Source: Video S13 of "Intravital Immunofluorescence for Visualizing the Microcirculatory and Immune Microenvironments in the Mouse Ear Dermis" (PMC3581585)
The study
The authors develop a method to antibody-stain the surgically exposed dorsal ear dermis of living, anaesthetised mice and film immune cells with the vessels and matrix around them.

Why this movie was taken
It is part of a comparison of the behaviour of different leukocyte types in the skin. Green: dendritic cells grown from the bone marrow of an EGFP-expressing mouse, matured with LPS for 24 h, and laid onto the exposed dermis for 30 min before unattached cells were washed off. Red: antibody staining for Lyve1, marking initial lymphatic vessels (the video caption gives Alexa 594 for detection). Single view, wide-field fluorescence stereomicroscope, no optical sectioning, so depth cannot be resolved. White arrows were added by the authors. The printed clock shows time of day, from 5:41:07 PM to 10:47:31 PM, about 5.1 h (caption: 5.2 h). Scale bar 75 µm.

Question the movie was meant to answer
How, if at all, do the overlaid dendritic cells move and change shape in the living dermis, and how do they behave relative to the Lyve1-stained vessels?

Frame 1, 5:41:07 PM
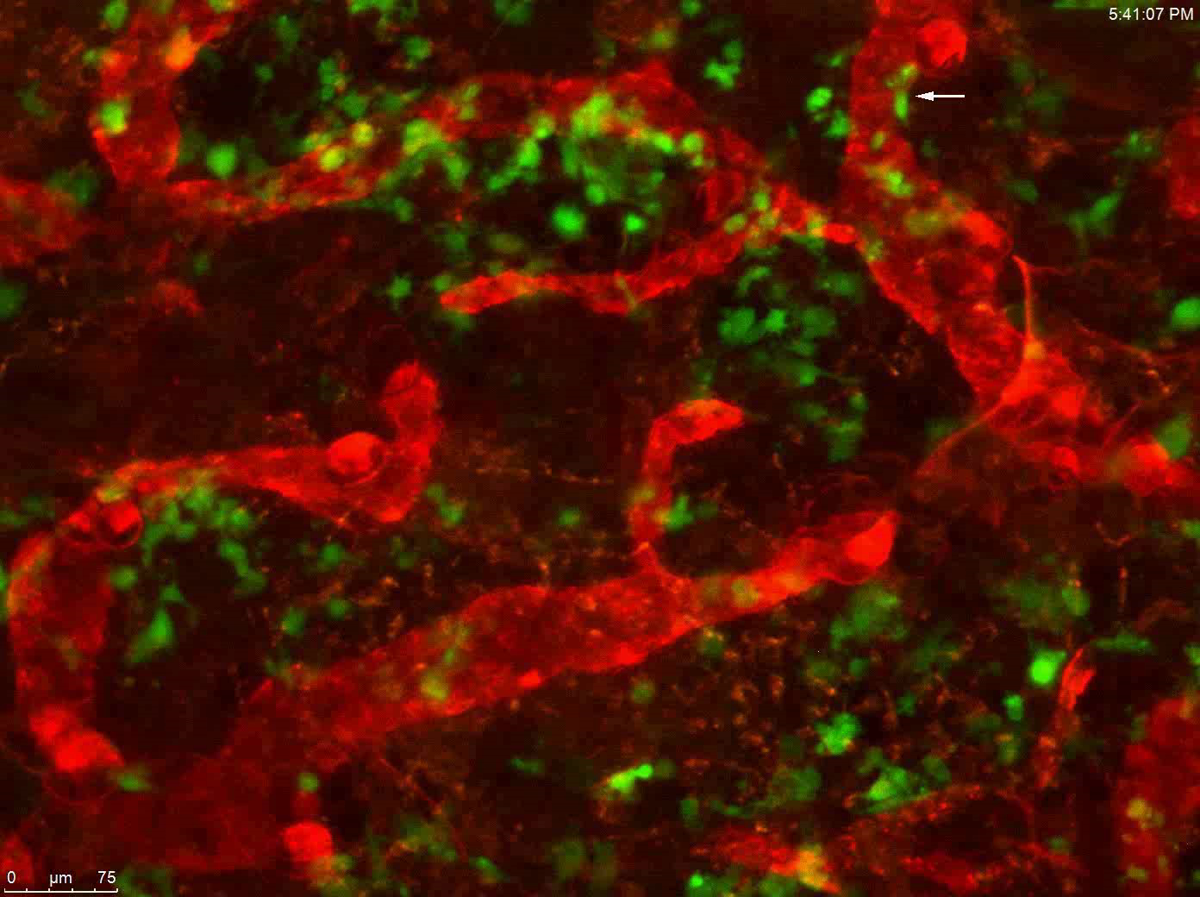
The system is the lymphatic drainage bed of living ear dermis, newly seeded with mature dendritic cells. Lyve1 antibody outlines the initial lymphatics, wide, thin-walled tubes, several of which taper to closed tips, as expected of capillaries that begin blindly in the tissue. In other work, their endothelial cells overlap in flap-like junctions that admit fluid and cells and secrete CCL21, which binds the matrix around them. LPS-matured dendritic cells typically raise CCR7, sense this chemokine, squeeze through the matrix by amoeboid crawling and enter these vessels to reach the lymph node. The experiment asks whether cells laid on the exposed dermis do any of this over about five hours.

At the start, the EGFP dendritic cells are unevenly spread, with dense groups along the upper vessel branches and in the spaces between branches, and few in other stretches of matrix. Many are compact or rounded, roughly 10–20 µm across, while some are angular or elongated, including the arrowed one at a vessel margin, so some have probably already begun to attach and polarise. Many overlap Lyve1-positive walls, but without depth resolution they could lie above, against or inside the vessel. One frame cannot show whether this clustering reflects attraction or uneven deposition.

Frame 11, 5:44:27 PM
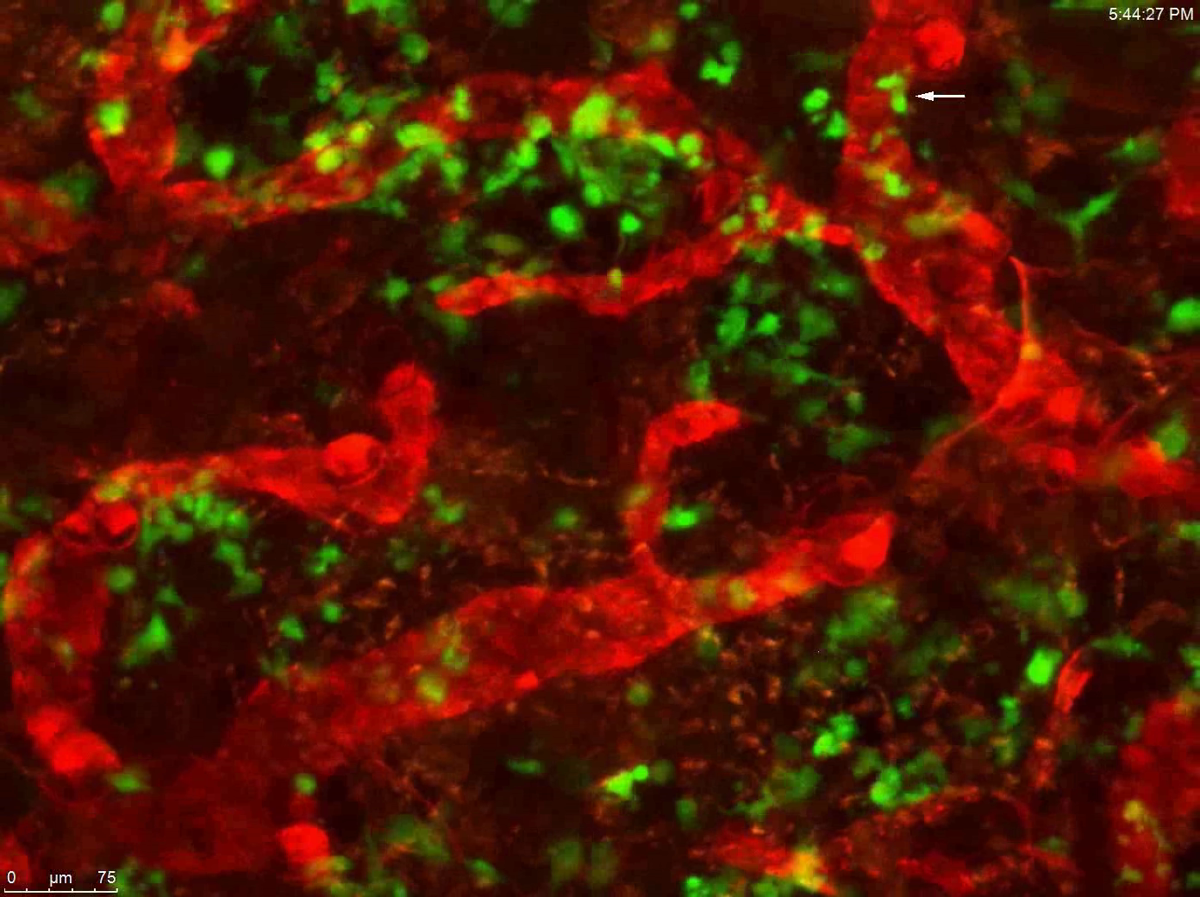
Some dendritic cells are alive and already remodelling their shape within minutes, while most of the population stays in place. The clearest is a cell lying across the narrow blind-ended upper branch. It begins as a thin strip about 25 µm long, gathers its body toward one vessel margin, and ends as a compact cell of roughly 10 µm, with only a faint remnant over the vessel. Its body shifts about 10–15 µm in just over 3 min. This fits amoeboid movement, probably an actomyosin contraction that retracts the trailing part.

The move goes toward the vessel edge, so it gives no evidence of entry, and its depth is unknown. The arrowed cell, or a pair in contact, takes on a broader, lobed outline without leaving the vessel margin, and a cell beside the curved capillary becomes more compact. Many other cells look brighter and sharper, probably from a focus or exposure change. The lymphatics keep their form, and there is no collective drift toward them.

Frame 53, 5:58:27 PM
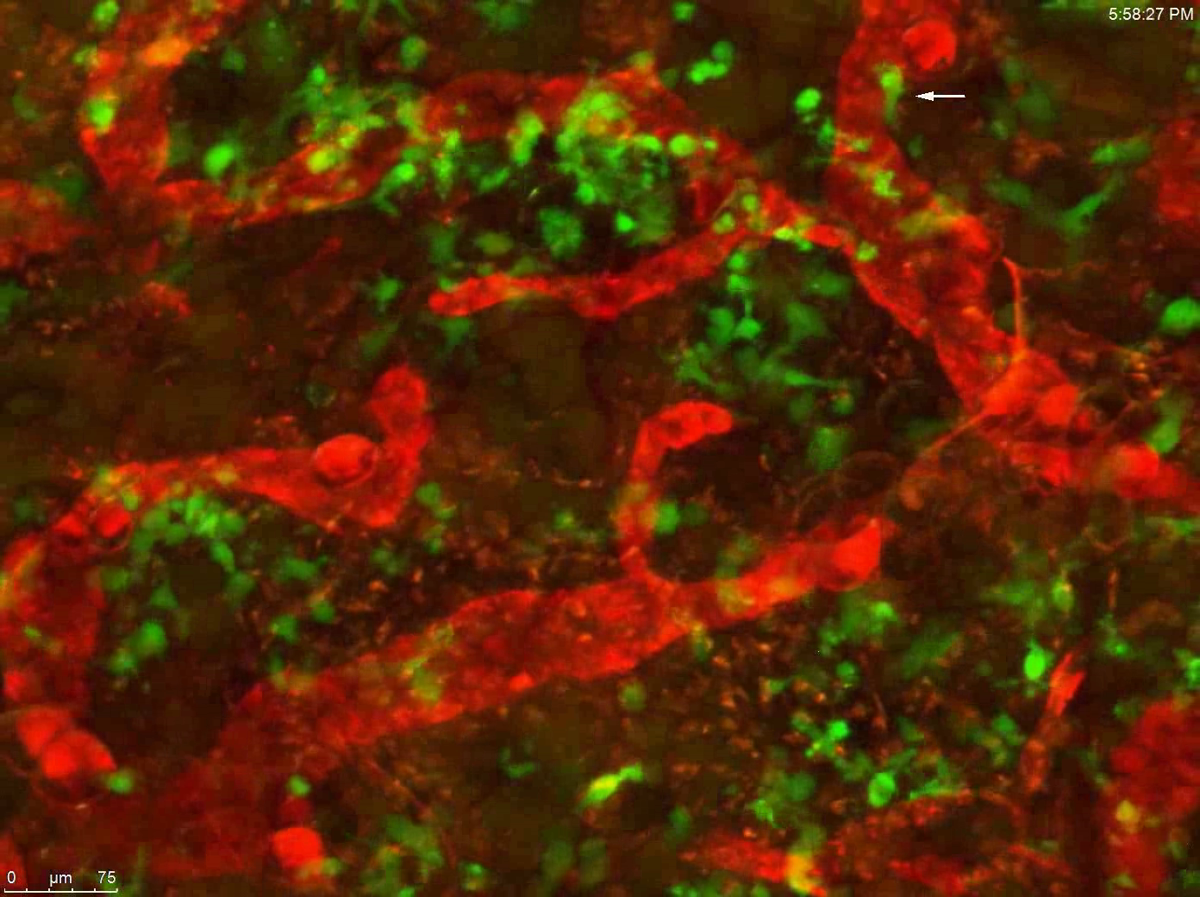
Most dendritic cells are now exploring the matrix with protrusions more than travelling through it. In the pocket between the large vessel and the curved capillary, several angular cells put out thin processes within about 7 min, and some become branched. One tapers into a spindle roughly 40 µm long, while its neighbours keep much the same arrangement. This fits actin-driven extension and adhesion by mature dendritic cells gripping or probing fibres. Cells among the upper branches and in the lower tissue also become more irregular, so the response is not confined to vessel margins.

The cell that retracted at the narrow branch is the exception, because it lets go of the vessel. By 5:52 PM it lies in the matrix between the branches and crawls on, covering about 27 µm in under 3 min (near 10 µm/min), before fading among hazy cells around 5:56 PM. Contact with a lymphatic therefore did not hold it.

The cell beside the curved capillary repeatedly broadens and gathers itself, yet stays at that margin. The arrowed cell contracts from two lobes to a more compact body, then trails a tail along its vessel. Softer outlines at the end partly reflect haze, so they do not prove spreading.

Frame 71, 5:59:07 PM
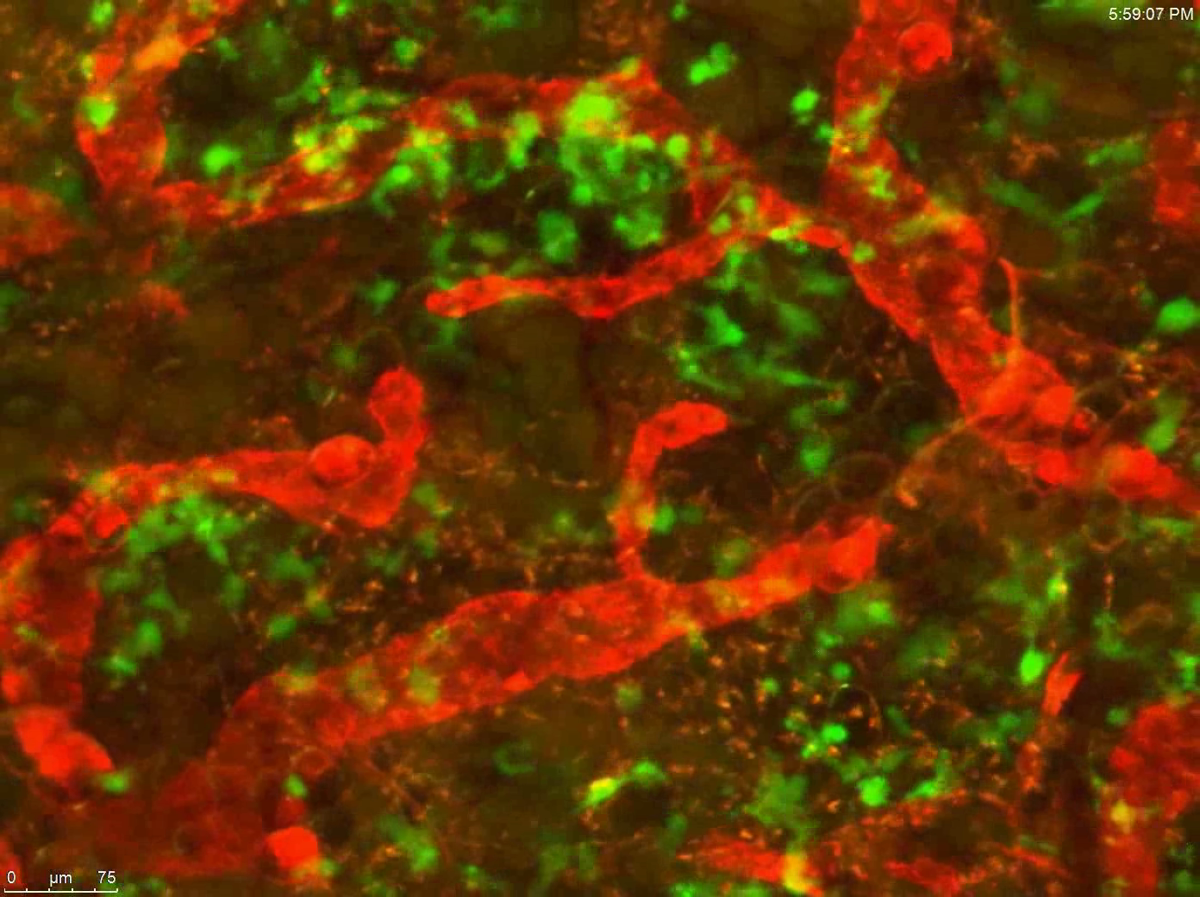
One dendritic cell now crawls across a lymphatic while most of the others hold their places. The arrowed cell sends a long process diagonally from the margin across the Lyve1-positive wall and its body follows, so that it ends as a stretched streak over the vessel, its bulk about 20 µm from where it began. A leading extension followed by the cell body is what actin-driven crawling with rear contraction would produce. It could be on the outer face of the wall, beneath it or squeezing through; depth is unresolved, so entry is not shown.

The printed clock advances only 40 s, which would mean about 30 µm/min, too fast for most dendritic cells. Cells across the field also change from image to image as much as they do elsewhere at 40 s spacing. The time stamps are therefore probably compressed, and several minutes have likely passed, giving a plausible 3–4 µm/min.

Over such an interval, the unchanged spindle and angular cells in the pocket below the large vessel are truly anchored, probably by adhesion to fibres. The brighter patch at the upper branch is poor evidence of cells gathering, because haze rises across vessels and cells together.

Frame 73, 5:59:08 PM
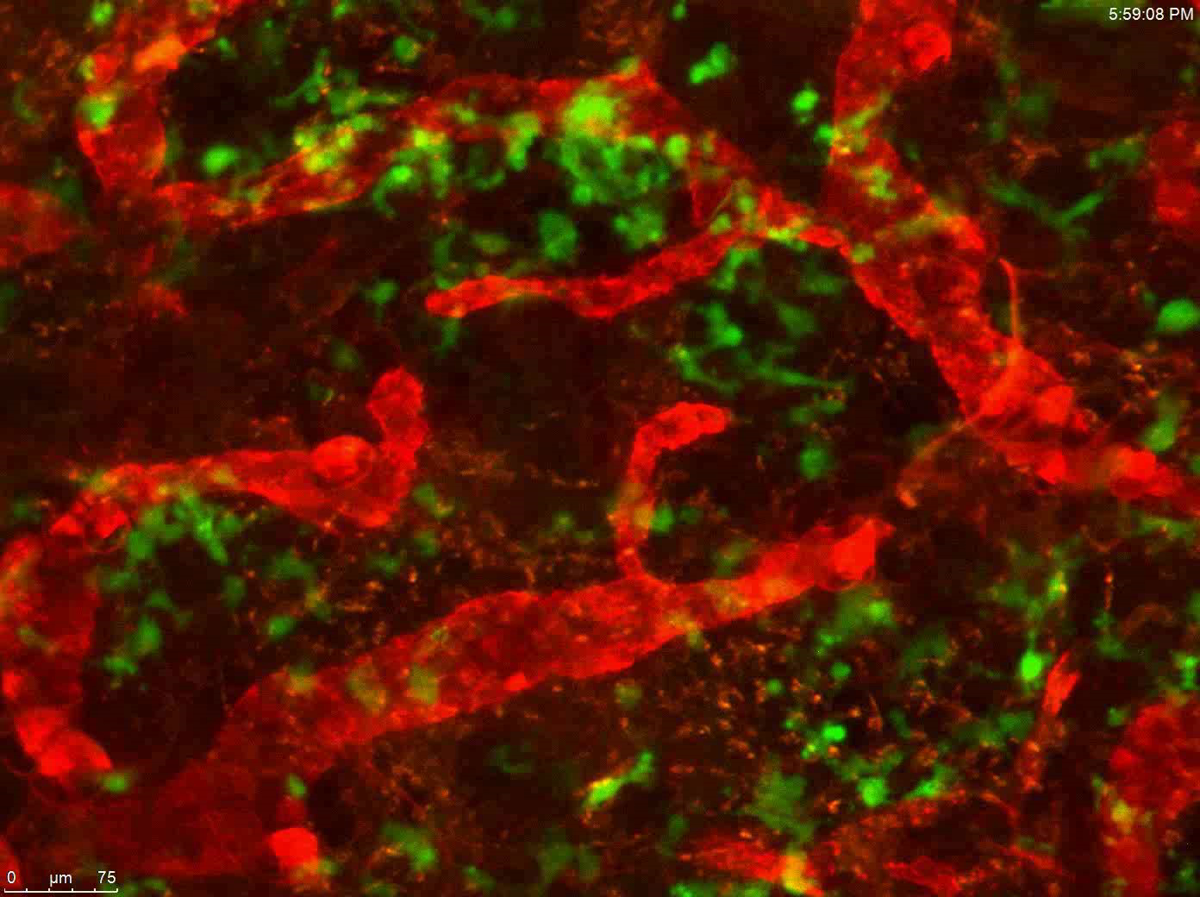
The dendritic cells and lymphatics hardly change between these two images. The printed clock advances one second but is probably compressed here, so the true step may be nearer the usual 40 s, in which a cell crawling at several µm/min would still move only 2–3 µm. The spindle and angular cells in the pocket below the large vessel, the dense group on the upper branch and the Lyve1-positive walls all keep their places. The matrix darkens everywhere at once because background haze drops, so this is not loss of stain or cells leaving.

With less haze, thin processes are easier to see. The arrowed cell is clearly a narrow streak lying diagonally over its vessel, so it has not been lost; whether it lies over, under or in the wall is still open. The pocket spindle still has its long taper, a cell beyond the large vessel is forked, and a bright rounded cell in the lower tissue has a fine strand reaching toward a neighbour. Their persistence supports the reading that these cells are extending into the matrix, probably with actin-rich processes. Whether that strand is a probe, a trailing tail or contact between two cells cannot be told here.

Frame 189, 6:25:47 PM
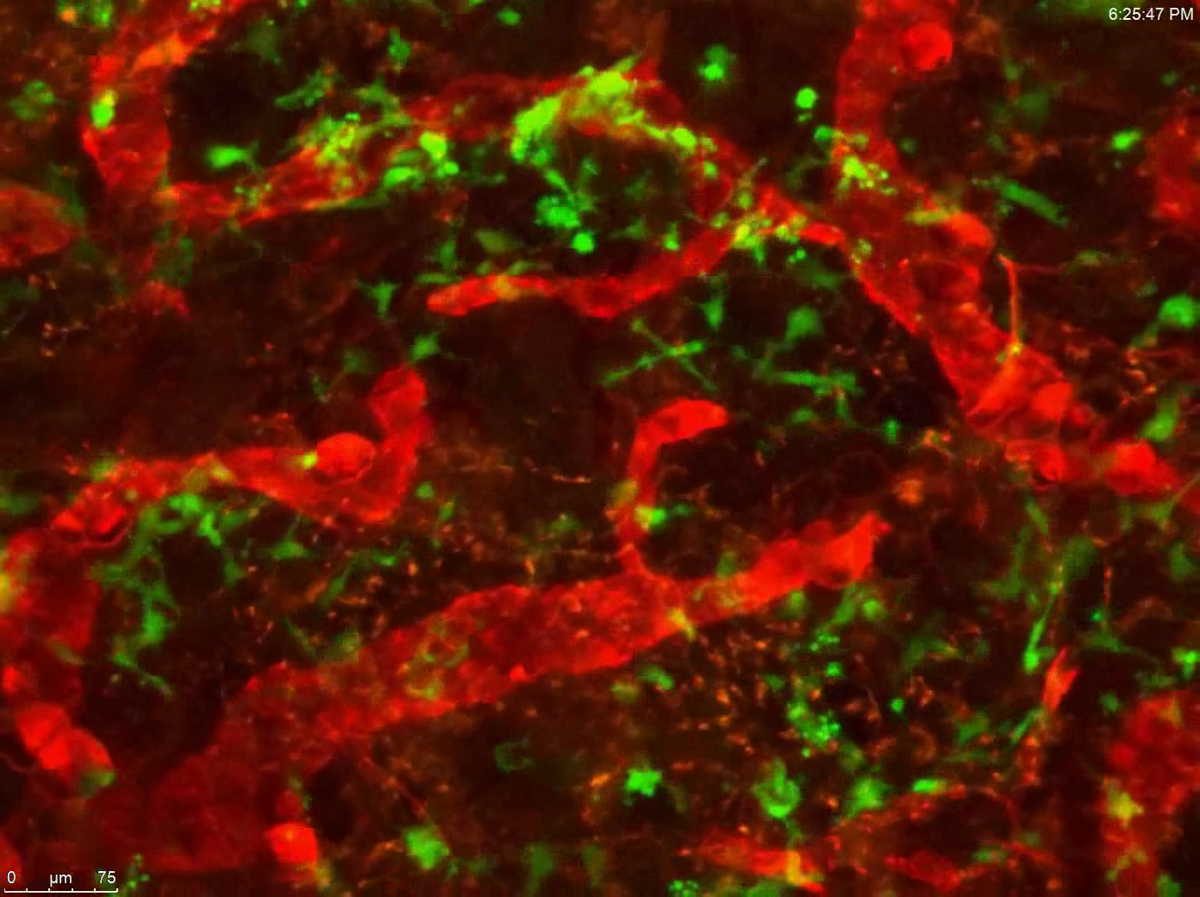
The dendritic cells now split between anchoring and crossing vessels. Most turn from blurred angular bodies into thin, branched forms while staying put. In the pocket below the large vessel, processes lengthen into straight, crossing arms up to roughly 70 µm across, possibly from more than one cell. The cells beside the left lymphatic also become branched. Such straight arms suggest actin-driven extension along collagen fibres, with adhesion resisting net travel.

Two cells travel over lymphatics. The arrowed cell draws in its tail and gathers, about 25–30 µm further on, into a bright body at the opposite margin of its vessel, where it stays. Another crawls from the matrix to the lower margin of the left lymphatic by 6:15 PM and ends on the other side of the rounded bulge, about 60 µm away. Crossing from one margin to another fits crawling over or beneath the wall at least as well as entry.

Below the upper branch, a round cell creeps only about 20 µm while its neighbours become beaded, as do some cells in the lower tissue; blebbing, clustering or early fragmentation could explain this. The diffuse group beneath that branch thins while sharp, bright signal lines the vessel margin, partly because haze falls. The clock runs irregularly here, so slow rates are not safe.

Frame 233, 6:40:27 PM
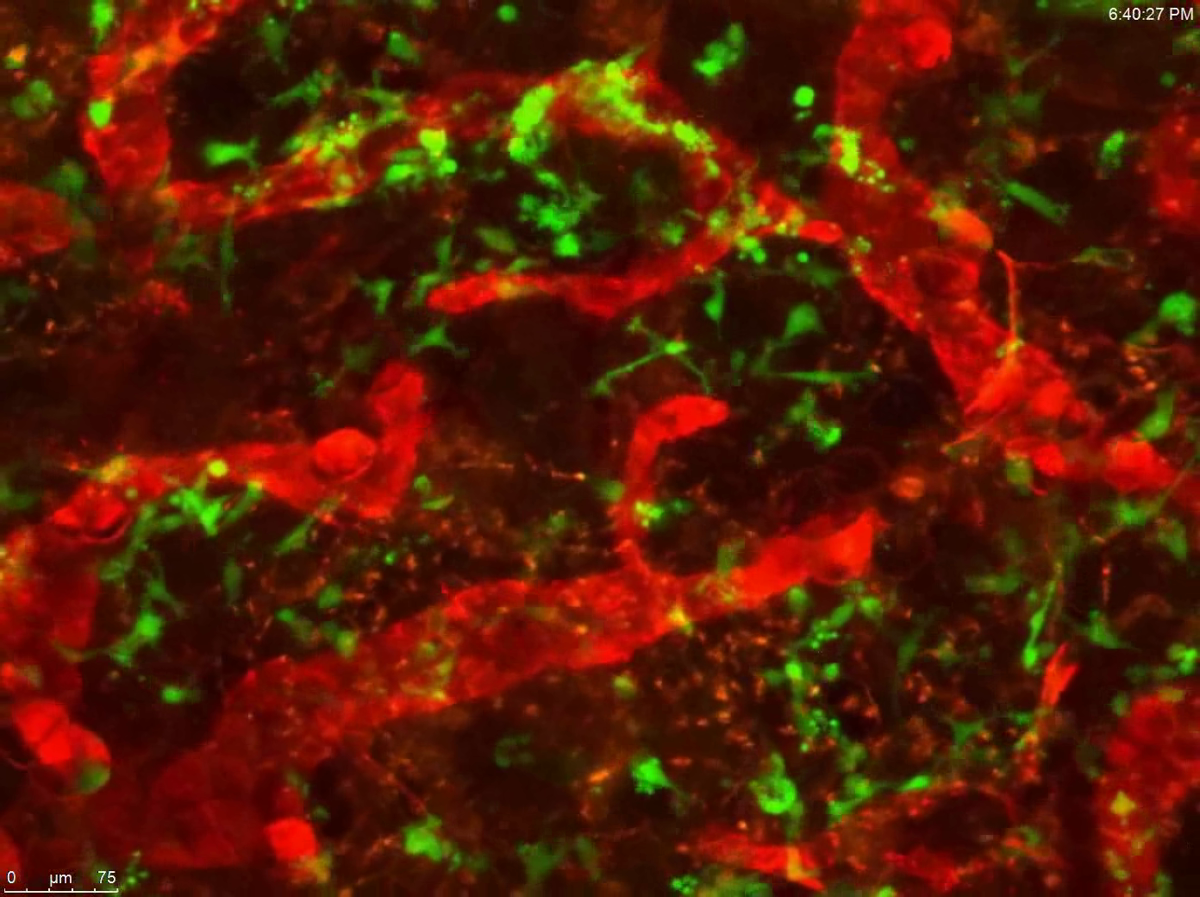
One dendritic cell now travels along a lymphatic. The compact, bright cell that had crossed the rounded bulge of the left lymphatic slides about 60 µm along the vessel, away from its blind tip and toward the wider trunk. It takes about 9 min, averaging 6–7 µm/min and moving fastest at the start, then stops for the last 5 min. The path suggests guidance along the endothelium or crawling inside the lumen. The direction fits drainage, but the halt argues against simple carriage by flow. It does not exclude a position inside, because in other work dendritic cells in skin lymphatic capillaries spend long periods arrested (PMC6440485). Depth remains unresolved.

Most dendritic cells remain anchored. In the pocket, the crossed arms persist and bend while the neighbouring spindle thins into a longer, forked process, and a cell beneath gathers into a bright, lobed body. At the curved capillary, one cell slips about 10 µm off the outer margin while its partner stays, so vessel contact does not always lead inward. Beside the left lymphatic, branched cells partly retract, showing that their extensions are reversible.

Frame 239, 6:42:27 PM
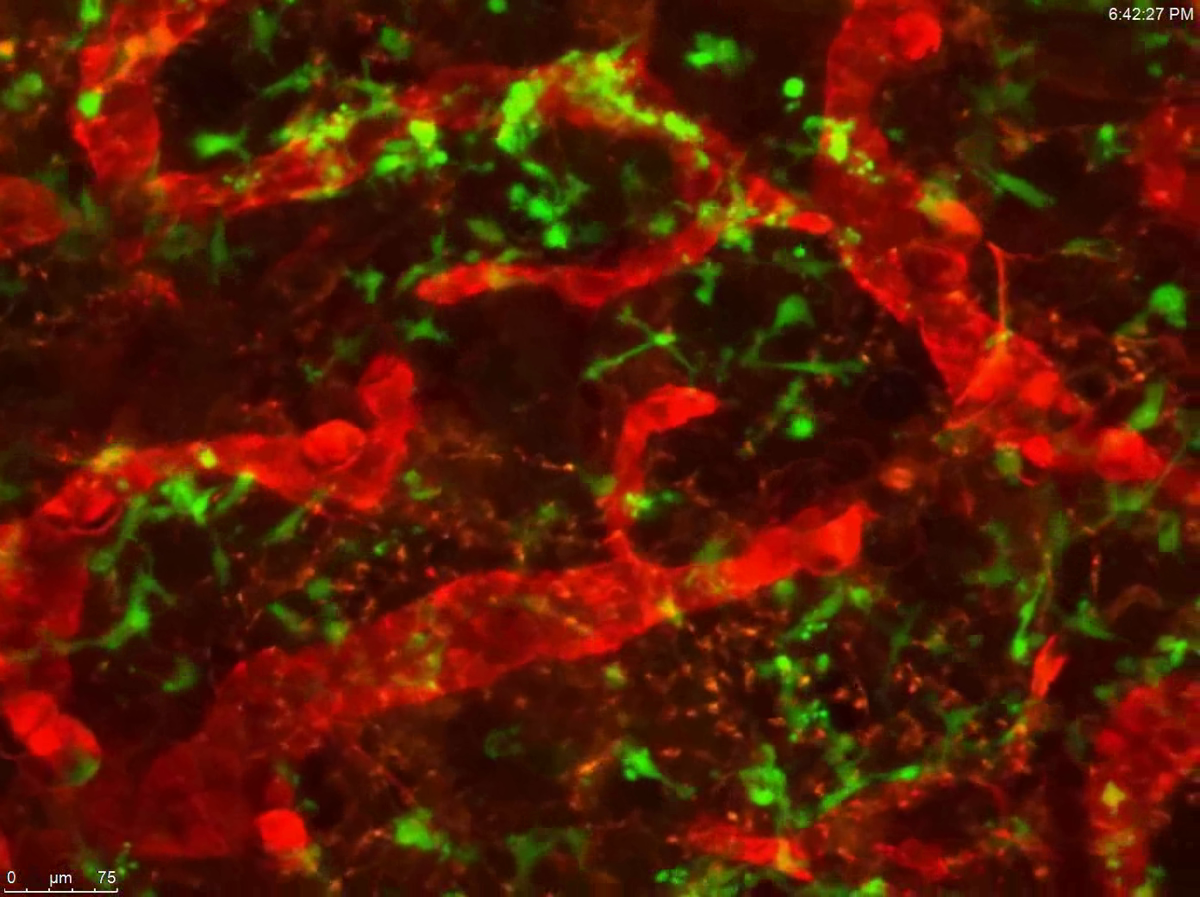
One dendritic cell pulls in its extensions and rounds up within two minutes, while most of the others stay anchored. In the pocket beyond the tip of the curved capillary, the lobed body noted earlier first becomes triangular, then a compact ball with a faint trailing strand. Its brightest part ends less than 10 µm away relative to the vessels, so this is reshaping more than travel. Actomyosin contraction with release of adhesions probably drives it; the cell could be preparing to crawl or simply letting go of the matrix.

The crossed arms and long spindle nearby keep their form, which suggests that each cell controls its own contraction. The cell that seemed to slide along the left lymphatic now keeps its place on the vessel, confirming the halt and weakening passive transport in lymph. The pair at the curved capillary also stays put. Vessels and cells shift together by about 8 µm, which is tissue or stage drift, not migration.

